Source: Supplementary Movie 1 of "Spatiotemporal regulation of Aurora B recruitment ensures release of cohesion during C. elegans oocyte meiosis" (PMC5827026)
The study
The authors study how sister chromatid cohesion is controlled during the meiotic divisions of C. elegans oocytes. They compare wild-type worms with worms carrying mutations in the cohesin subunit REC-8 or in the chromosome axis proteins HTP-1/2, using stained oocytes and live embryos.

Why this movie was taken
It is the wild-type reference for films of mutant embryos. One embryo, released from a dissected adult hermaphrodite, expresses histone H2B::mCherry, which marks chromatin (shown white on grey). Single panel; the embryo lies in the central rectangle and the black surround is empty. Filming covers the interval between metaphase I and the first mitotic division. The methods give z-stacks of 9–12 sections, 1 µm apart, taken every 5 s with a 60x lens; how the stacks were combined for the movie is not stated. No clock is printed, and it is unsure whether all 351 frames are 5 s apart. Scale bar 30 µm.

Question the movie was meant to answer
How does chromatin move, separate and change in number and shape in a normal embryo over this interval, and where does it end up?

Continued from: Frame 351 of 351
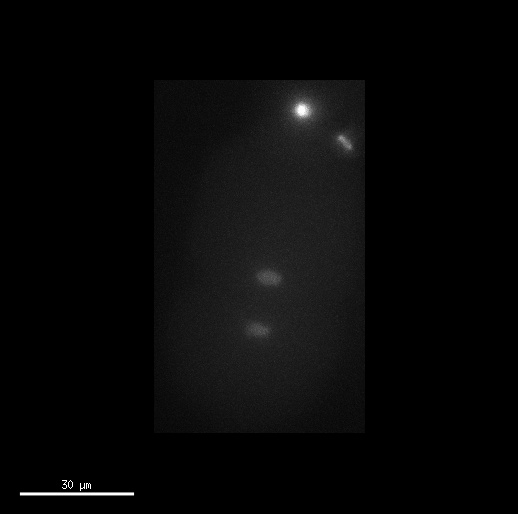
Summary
This fertilised egg halves its maternal genome twice, then unites what remains with the sperm genome. Times assume 5 s per frame. Six bivalents stand at or near metaphase I at frame 1. Homologues form two clear sets by frames 36–50 (3–4 min), presumably as separase releases chromosome-arm cohesion while protected REC-8 holds sisters. The outer set becomes first polar body chromatin, while six inner chromosomes scatter and regroup by frames 105–112 (about 9 min). Sisters part clearly by frames 164–183 (14–15 min), leaving outer, second polar body chromatin and an inner maternal set. Both parental genomes decondense by frame 221 (18 min). A transient constriction, most likely the pseudocleavage furrow, forms from about frame 214, is deepest around frames 240–255 and is gone by frame 276; meanwhile the pronuclei approach and probably meet around frame 272 (23 min). The chromosomes condense, the nuclear outline disappears around frame 294 (24 min), and one mitotic plate forms by frame 313 (26 min). It splits by frame 325 (27 min), and the film ends in late anaphase or early telophase as a shallow cleavage furrow begins (frames 345–351). Spindles, cohesin and membranes are unlabelled, so their roles are inferred.

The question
The movie answers this clearly for the order of events and partly for exact counts and destinations. Six bodies (frame 1) divide into two sets (36–67); six remain inside (77–112), then divide again (164–183), without visible laggards. Overlap prevents a full count of both anaphase products, so equal segregation is likely rather than proven. Two chromatin masses remain at one end. The maternal set becomes a round pronucleus (190–238), crosses the furrow to join the sperm's (264–286), and probably contributes to the mitotic plate (313–322) and both daughter sets (325–351). Polar body extrusion is inferred. The scale bar makes the egg about 84 µm long, against about 56 µm in other work (PMC13712525), so bar-based lengths and speeds are probably about 1.5 times too large. Timing looks sounder for mitosis: envelope breakdown to plate takes about 95 s here and to first furrowing about 255 s, against 115 and 244 s elsewhere (PMC11022077). The meiotic frame interval remains unchecked.

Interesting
First, the two polar bodies' chromatin behaves differently: the first stays compact, while the second forms a crescent and ring (frames 286–341). The second may build a small nucleus because it leaves at meiotic exit, when CDK1 activity falls. I am moderately sure of the difference, less of the cause. Lamin or nucleoporin markers with a membrane label would test it.

Second, the retained chromosomes scatter abruptly between divisions (frames 72–83), yet all six regroup. Spindle disassembly may briefly free them within a confining region. The scattering is clear; its cause is a guess. Imaging tubulin and membranes, then perturbing spindle disassembly, would test it.

Third, the mitotic sets move in sequence: the posterior set first, the anterior later (frames 326–345). Unequal cortical pulling or whole-spindle displacement could cause this. I am fairly sure of the motion, less of its cause. Tracking centrosomes with GPR-1/2 depletion or spindle cutting would separate these.

